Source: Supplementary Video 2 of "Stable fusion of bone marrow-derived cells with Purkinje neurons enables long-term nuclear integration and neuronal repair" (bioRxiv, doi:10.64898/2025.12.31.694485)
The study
The authors use two-photon imaging through a cranial window over the cerebellar vermis of living mice to study bone marrow-derived cells (BMDCs) and Purkinje neurons (PNs). L7Cre-2 mice were irradiated, then given bone marrow from mice ubiquitously expressing EGFP. A Cre-dependent AAV encoding tdTomato was later injected locally to label PNs.

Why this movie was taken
It is a time-lapse of both cell types in one field, in an anaesthetised, head-fixed mouse. Magenta: PNs (tdTomato). Cyan: BMDCs (EGFP). Single merged panel, excitation 930 nm. The caption gives recording at 0.4 frames/s and playback at 10 frames/s. The printed clock runs from 00:00 to 00:49; its units are not stated, but the frame count fits hours:minutes better than minutes:seconds. Scale bar 50 µm.

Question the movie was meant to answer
What do the BMDCs do over time in the living cerebellum, in shape and position, and how do they relate to the labelled PNs?

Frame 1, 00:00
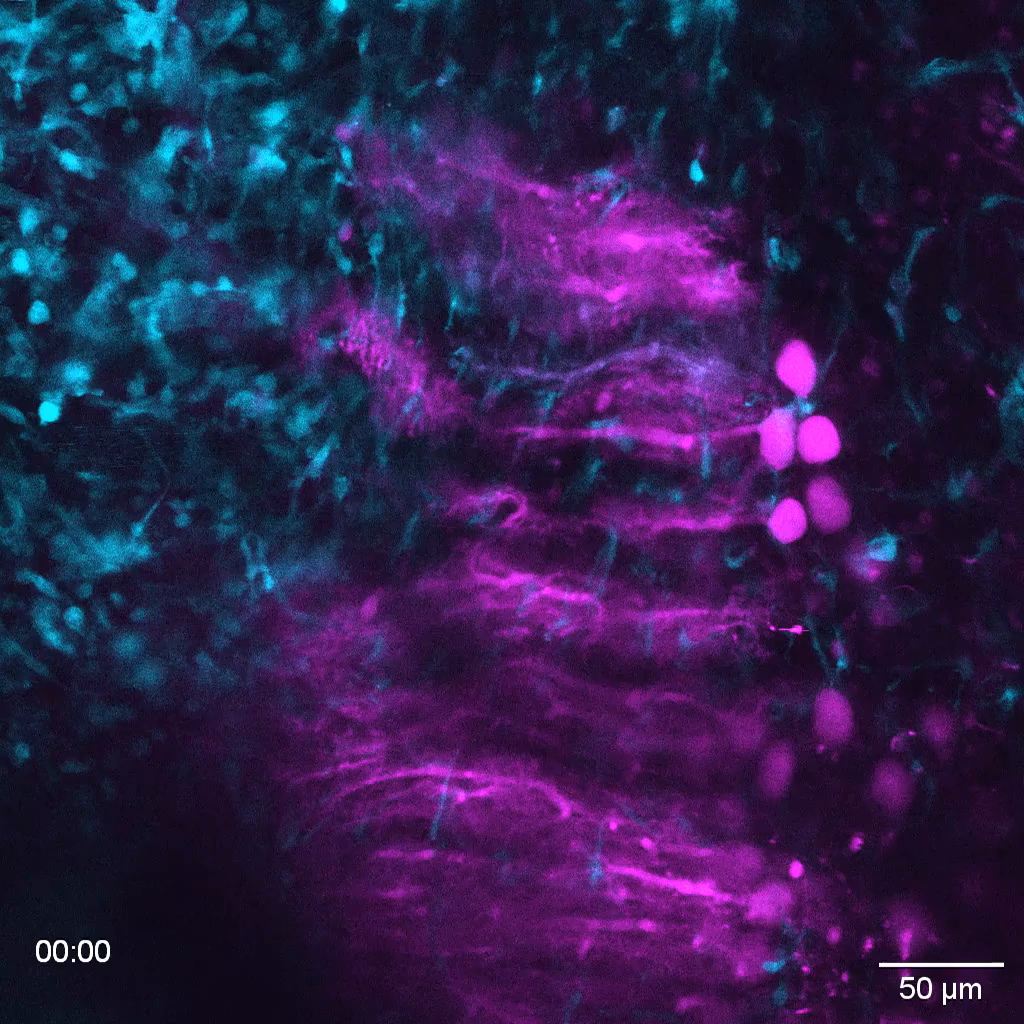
This is the cerebellar cortex of a living mouse whose blood-forming system was replaced with EGFP-expressing marrow. Purkinje neurons are its sole output: their dendrites collect parallel- and climbing-fibre input in the molecular layer, and their axons leave through the granular layer. Here tdTomato-filled somata form a loose row, with dendrites running roughly 150–200 µm away from them toward the presumed pial side, so the unlabelled tissue behind the somata is probably granular layer.

After irradiation, donor marrow supplies blood cells and, in other studies, ramified microglia-like brain macrophages [PMC6284018]. EGFP does not tell these fates apart. BMDCs crowd the zone beyond the dendrites, many rounded or stout, probably meningeal or perivascular macrophages. Among the dendrites and near the somata they are sparser and slimmer, some with fine processes. One compact BMDC sits wedged in the gap between three upper somata.

One dendrite-like arbor, with a dim soma-sized swelling at its base, carries both labels. Near the base its EGFP rises with tdTomato about twice as steeply as in other labelled dendrites and somata, so simple bleed-through is unlikely. Marrow cells can fuse with Purkinje neurons [PMC5954067], so this could be a fused cell, but overlap in depth is not excluded. One upper soma also looks EGFP-tinted, mainly at the pole touching the wedged BMDC, which suggests overlap there.

The labelled somata look smooth and plump, without obvious damage. Whether BMDCs move or keep contact with them, one frame cannot say.

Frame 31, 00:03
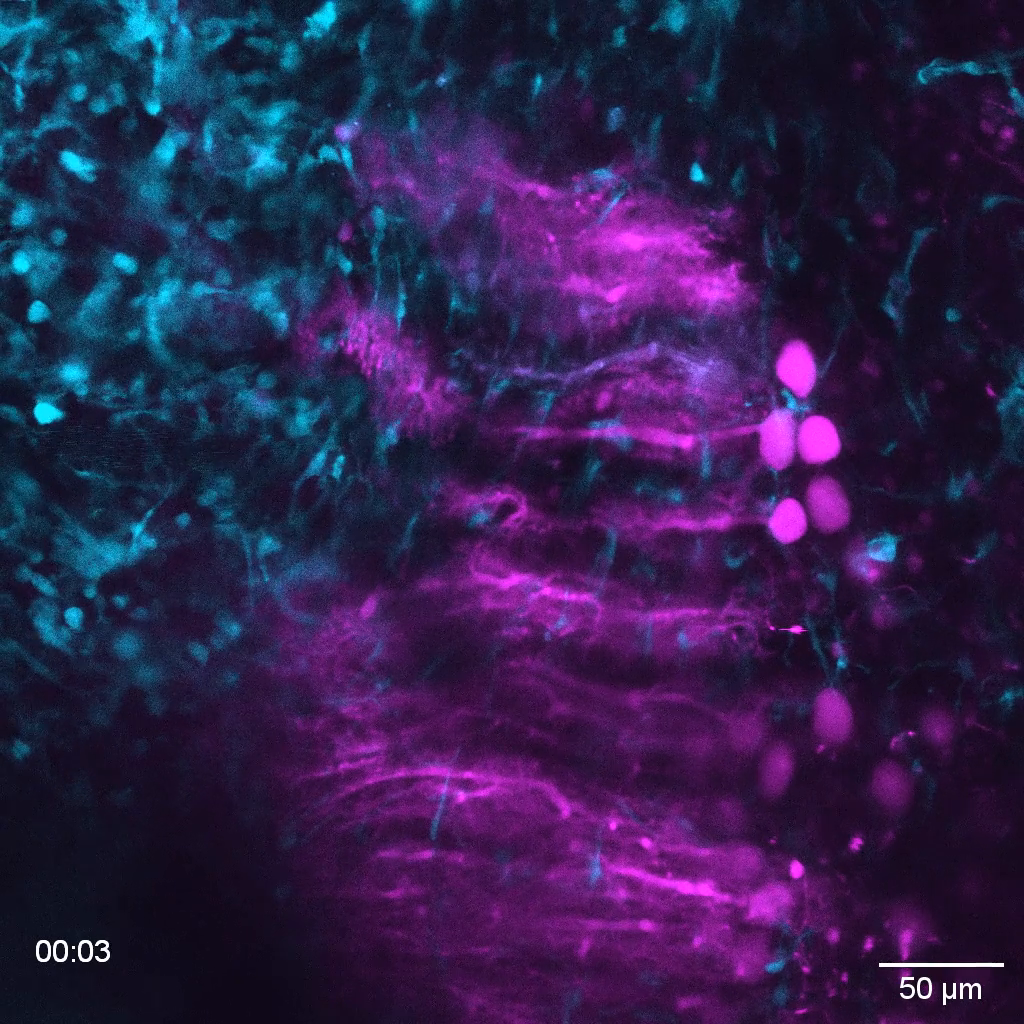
The donor-derived cells are already active both in the crowded zone and among the Purkinje somata. Beyond the dendrites, one at the border of the upper dendritic field broadens into a branched body, and farther down the same zone another spreads from a compact shape into separate finger-like extensions. A very bright round cell shifts between rounded and angular, and a neighbouring rounded pair draws into one oval outline. Such changes suggest actin-driven protrusion, as in motile macrophages or other leukocytes.

Between the upper somata, the compact wedged BMDC is squeezing through. It slides to the dendritic side of the gap by about 00:02, then stretches along the flank of the top soma, while a dim EGFP-positive web stays behind in the gap. The somata beside it do not shift, so drift cannot explain this. Cerebellar microglia in other mice move their cell bodies and can wrap Purkinje somata [PMC10198441], so this may be the same kind of patrolling; contact cannot be proved in one plane. Another slim BMDC, above the soma row, creeps several µm along a straight path.

Other slim cells among the dendrites barely change. The double-labelled arbor keeps its neuron-like shape and place, which makes a passing BMDC less likely as its source but does not prove fusion.

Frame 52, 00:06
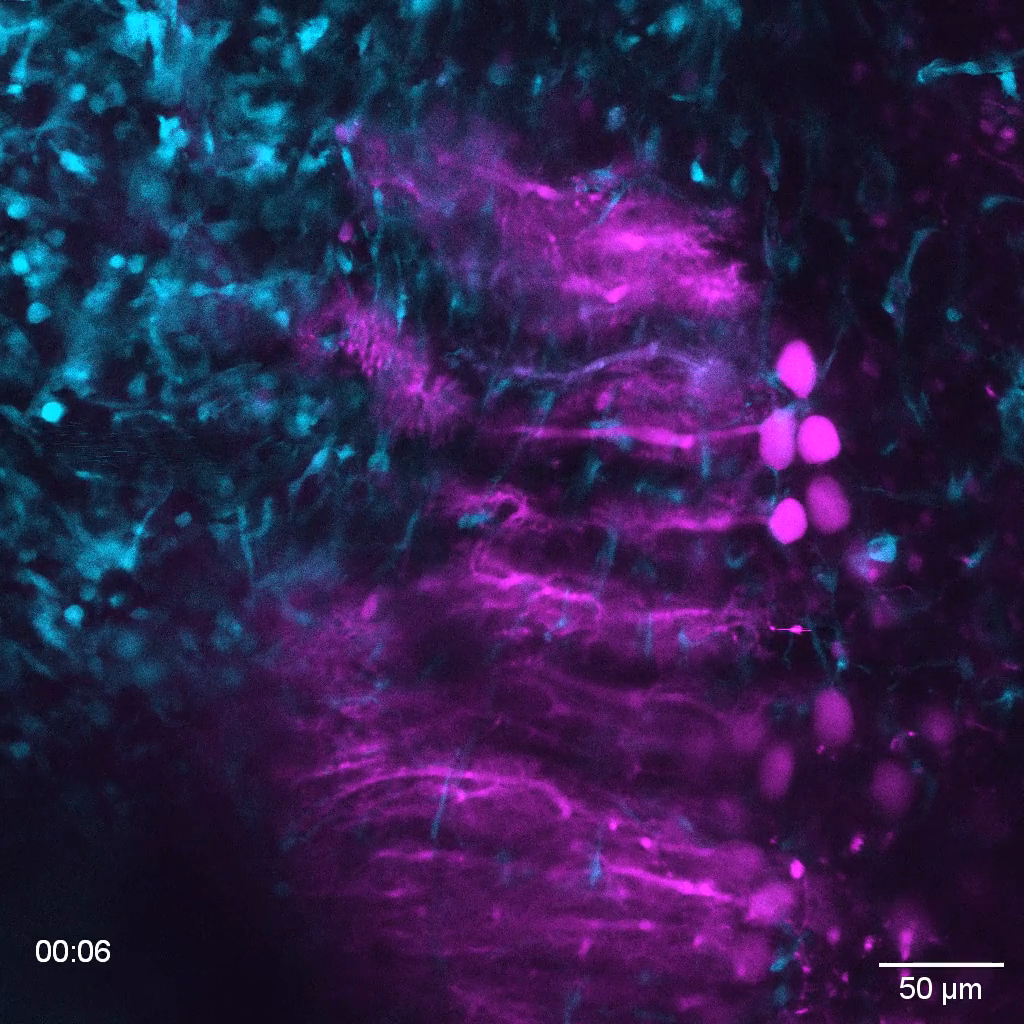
Donor-derived cells are crawling at two sites. Beyond the dendrites, a compact, rounded cell creeps about 10 µm, then late in the interval breaks into an angular body with short protrusions. That order fits a leukocyte or motile macrophage switching from a contracted to an actin-driven, spread shape, perhaps to probe its surroundings. If the clock reads hours:minutes, its speed is 3–4 µm per minute, typical of leukocytes crawling in other tissues.

Between the Purkinje somata, the BMDC that had stretched along the top soma pulls out of the gap on the dendritic side. Its body moves about 13 µm, passing along the soma as a narrow strand and rounding up beside it before dimming, probably as it leaves the plane. The thin EGFP-positive web in the gap stays, so that web is either its tail or a second, resident cell. Squeezing through so narrow a space fits amoeboid migration past neurons rather than static surveillance.

The very bright cell deep in the crowded zone rounds up again while hardly moving, so changing shape need not mean migrating. The neighbouring oval outline resolves into two bodies; since a pair had become one, regrouping or movement in depth is likelier than division.

Purkinje somata, their main dendrites and the double-labelled arbor stay put.

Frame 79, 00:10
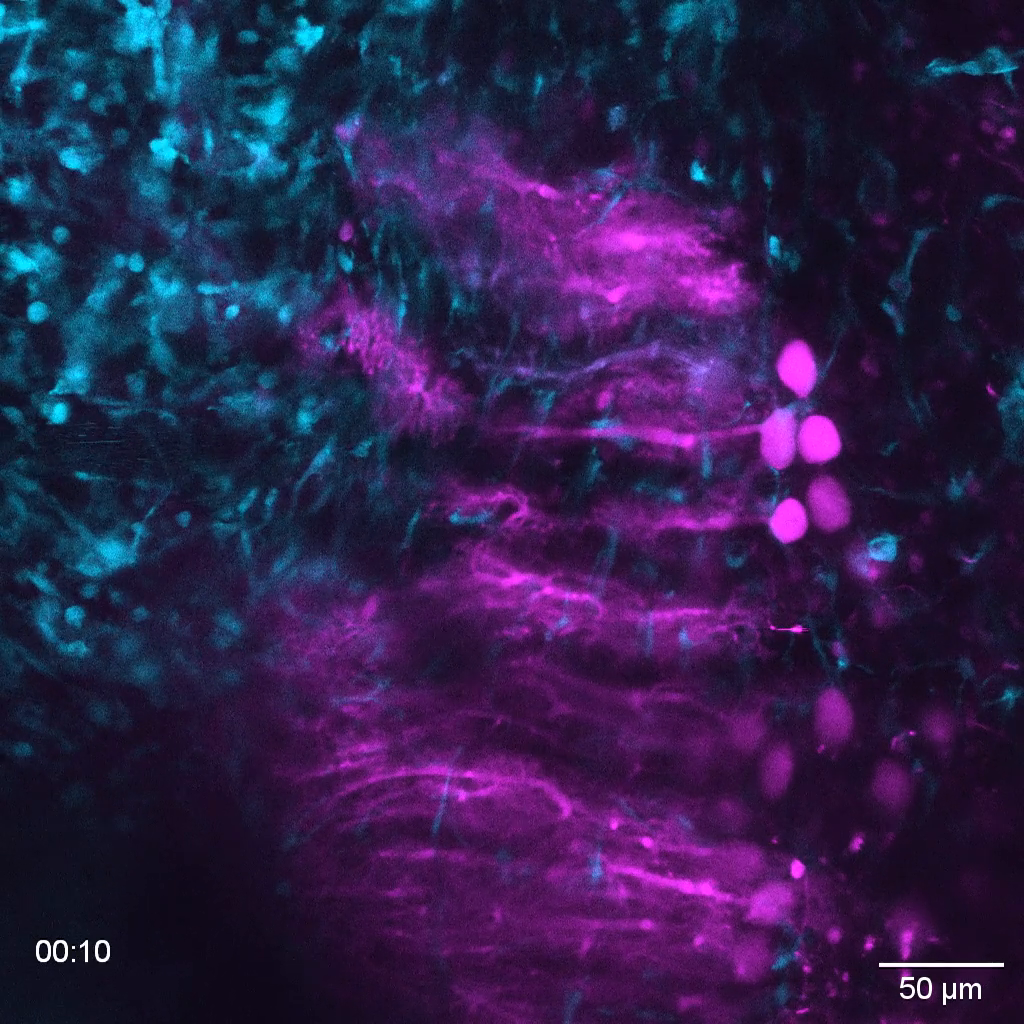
The motile donor-derived cells cycle between extending and retracting rather than simply spreading. The cell that had just put out protrusions draws them in early in this interval as its body shifts about 6–7 µm, stays compact, then extends a thin new process to one side by the end. Actin-driven extension followed by contraction would explain this, as in leukocytes sampling their surroundings, though tilting through the focal plane may contribute.

The very bright round cell moves only a few µm. Midway, a thin process appears between it and a neighbouring BMDC, and the cell then becomes smaller and angular. Which cell owns the process, and whether they touch, is unclear. Nearer the outer dendrites, a small round body appears late, probably entering the plane.

Among the neurons, the BMDC that squeezed out from between the upper somata fades into the molecular layer, and only the thin web in the gap remains, unchanged. The slim BMDC above the soma row keeps creeping along its straight path. A slim rod begins to separate from a BMDC among the dendrites. Behind the somata, a long BMDC also changes outline. The stout BMDC just behind the soma row, the neurons and the double-labelled arbor remain steady, with no sign of BMDCs converging on them.

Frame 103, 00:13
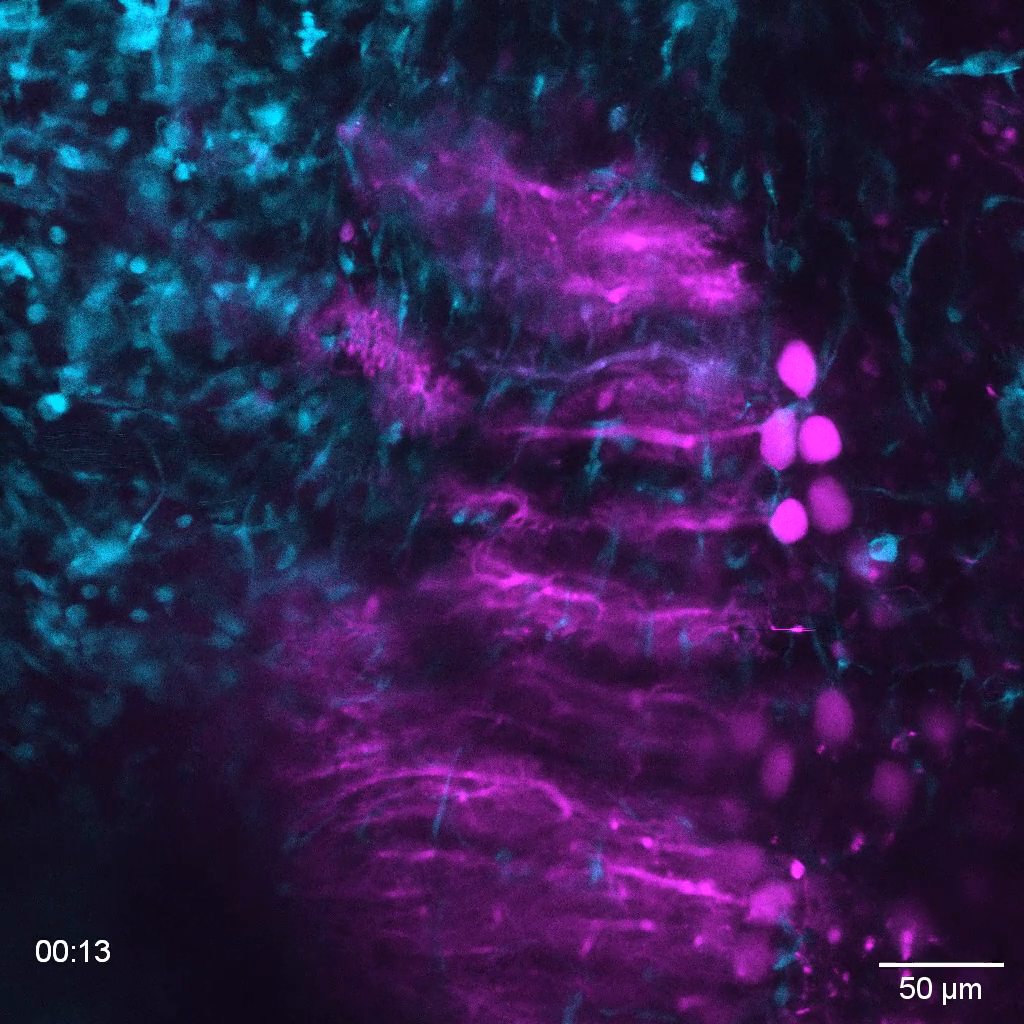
The donor-derived cell I have been following keeps crawling, and it shows how it moves. The thin process it extended swells at its end into a bulb by about 00:12, the rest of the body then empties into the bulb, and a compact round cell comes to lie roughly 13 µm farther on, leaving dimmer stationary neighbours behind. Protrusion first and body second, through what looks like a narrow passage, is typical of amoeboid leukocyte migration; at hours:minutes the rate is about 4 µm/min.

The very bright cell swells from its small angular form into a fuller body while its stout neighbour fades, so exchange of material or contact between them cannot be inferred.

Slim BMDCs among the neurons also travel. A rod-shaped body lengthens along a straight path between dendrites, a body shifts about 10 µm within the outline of the long BMDC behind the somata, and a small tapered body nears the upper soma row. Beside the top soma, on its granular-layer side, a forked process appears late. Paths this straight suggest guidance along a vessel or fibre, although neither is labelled. A small depth shift may account for some slim processes that fade.

The somata and double-labelled arbor persist unchanged, with no visible injury.

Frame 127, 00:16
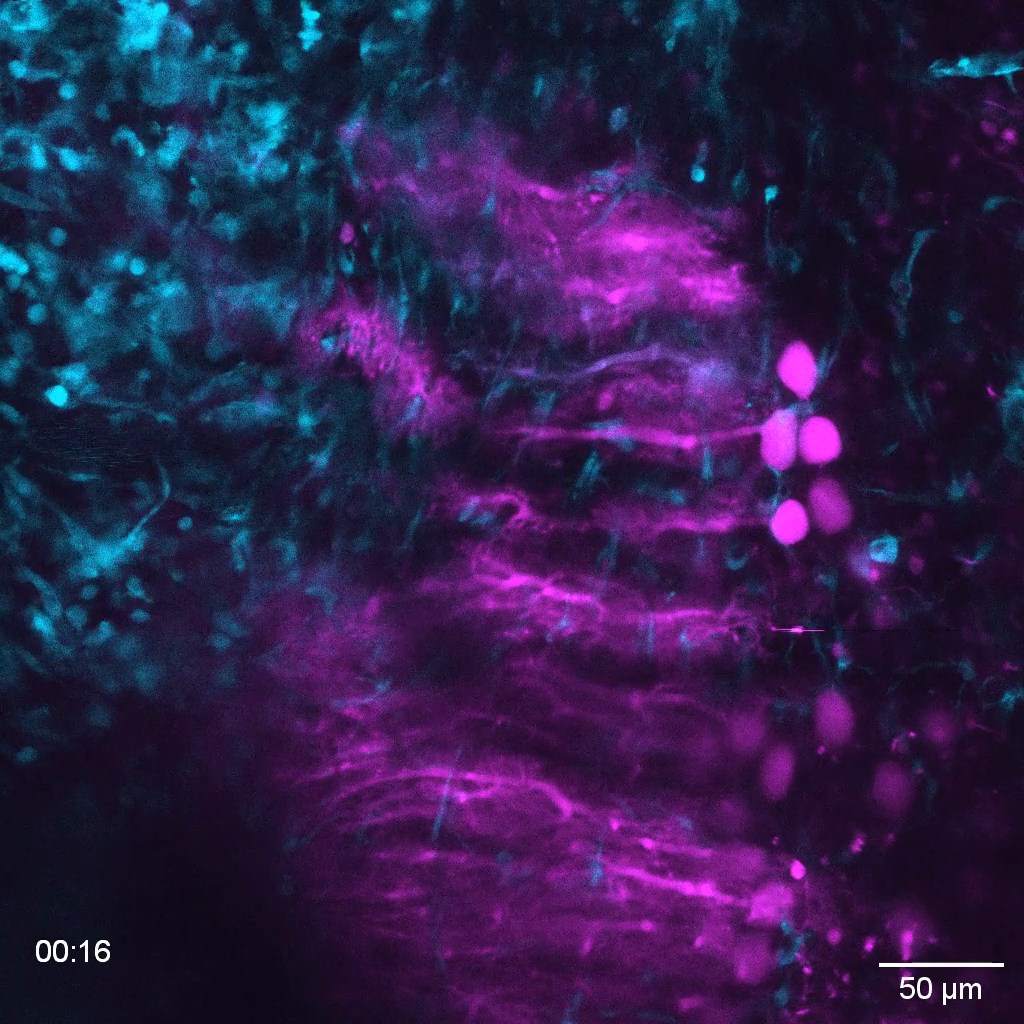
The crawling donor-derived cell polarises as it advances, which fits amoeboid motility. Its compact body first becomes notched and hooked, with two strands trailing, then moves about 8 µm as a bright bulb on a thin stalk, and is nearly gone by 00:16. The bulb is probably the cell body pulling ahead of a tail that is slow to detach. A curved body nearby at the end may be a neighbour, so I cannot claim the cell moved there.

The very bright cell contracts into a smaller, brighter body, shifting only about 3 µm. Its stout neighbour reappears midway, supporting movement in depth over loss.

Above the soma row, the small BMDC that has been gliding along a straight path rounds up into a bright bulb and stops, tethered by a thin stalk to a BMDC nearer the somata. It has covered about 30 µm since the start, so focal change does not explain its arrival. On the granular-layer side of the top soma, the forked process thickens and presses along the soma's flank, as if a BMDC were feeling its way over the neuron. The BMDC behind the soma row looks more ring-like, its centre having darkened; a slight focal change could explain that.

Purkinje somata and the double-labelled arbor hold steady.

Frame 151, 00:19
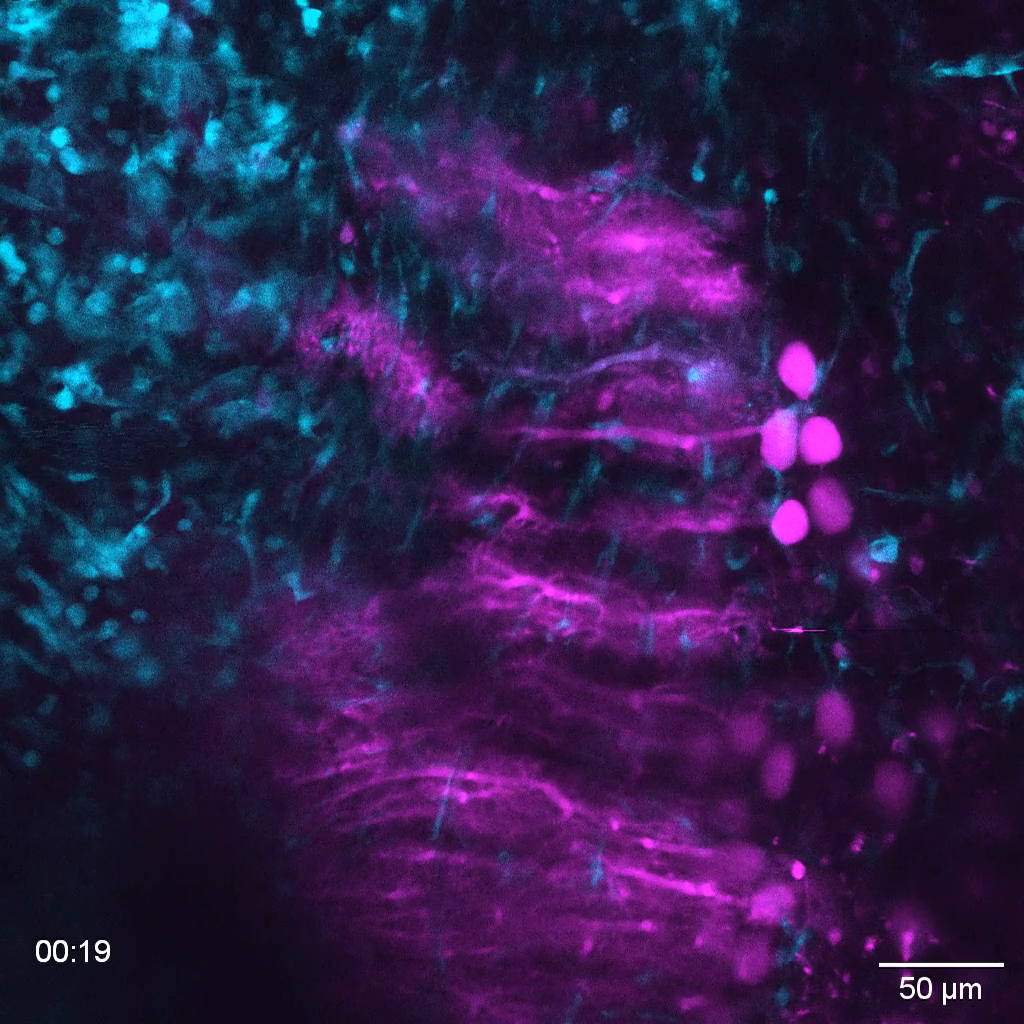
Crawling and shape cycling continue among the donor-derived cells beyond the dendrites. The clearest case is high in that zone, where one cell creeps about 12 µm toward and alongside a plump neighbour: its hooked body becomes lumpy midway, then rounds up at the end while the neighbour moves only a few µm. At hours:minutes this is about 4 µm/min, again compatible with a crawling leukocyte or motile macrophage. The very bright cell stays nearly stationary until late, when it shrinks and turns angular as its stout neighbour brightens.

BMDCs are working closely around neurons as well. The forked process beside the top Purkinje soma gathers into one bright strip that slides down the soma's flank toward the gap between the somata. Among the dendrites, the rod-shaped BMDC glides on about 10 µm along its straight path.

From midway, a compact EGFP-rich spot sharpens against the base of the double-labelled arbor. It is probably a BMDC body or process entering focus or moving in beside the neuron, so some EGFP there may belong to a separate cell; this weakens the case for fusion locally without explaining the whole arbor. Purkinje somata keep their shape and place under this traffic.

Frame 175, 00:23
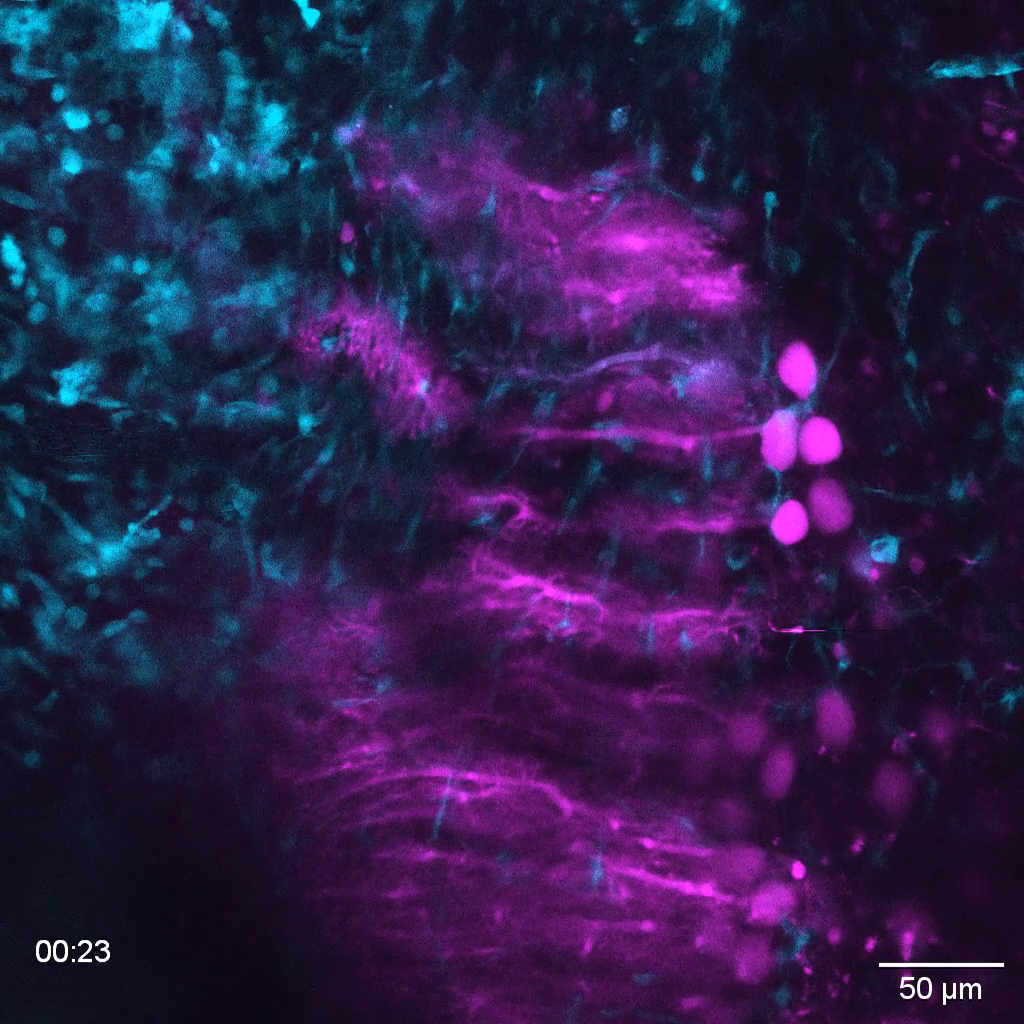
A BMDC is moving off the double-labelled Purkinje arbor. The compact EGFP-rich spot at the arbor's base elongates, slides about 7 µm off the swelling and breaks into a small branched shape beside it, while the branch and swelling keep both signals. The spot is therefore a separate BMDC or part of one that had lain against the neuron, leaving the arbor's own EGFP unexplained.

At the upper somata, the EGFP strip reaches the tip of the top soma and runs into the web filling the gap between the cells, as if a BMDC had travelled the length of that neuron. The slim rod among the dendrites also keeps gliding.

High in the zone beyond the dendrites, the rounded cell that had come alongside its plump neighbour moves about 10 µm farther away while the neighbour barely shifts, at roughly 3 µm/min if the clock is hours:minutes. It stays compact, as in amoeboid crawling that needs little spreading. The very bright cell does not travel: its round lower part and the angular part above it blend into one lumpy body, probably with its stout neighbour overlapping. Lower down, a slim BMDC gives way to a branched, star-like body, either spreading protrusions or coming into focus.

Purkinje somata keep their shape throughout.

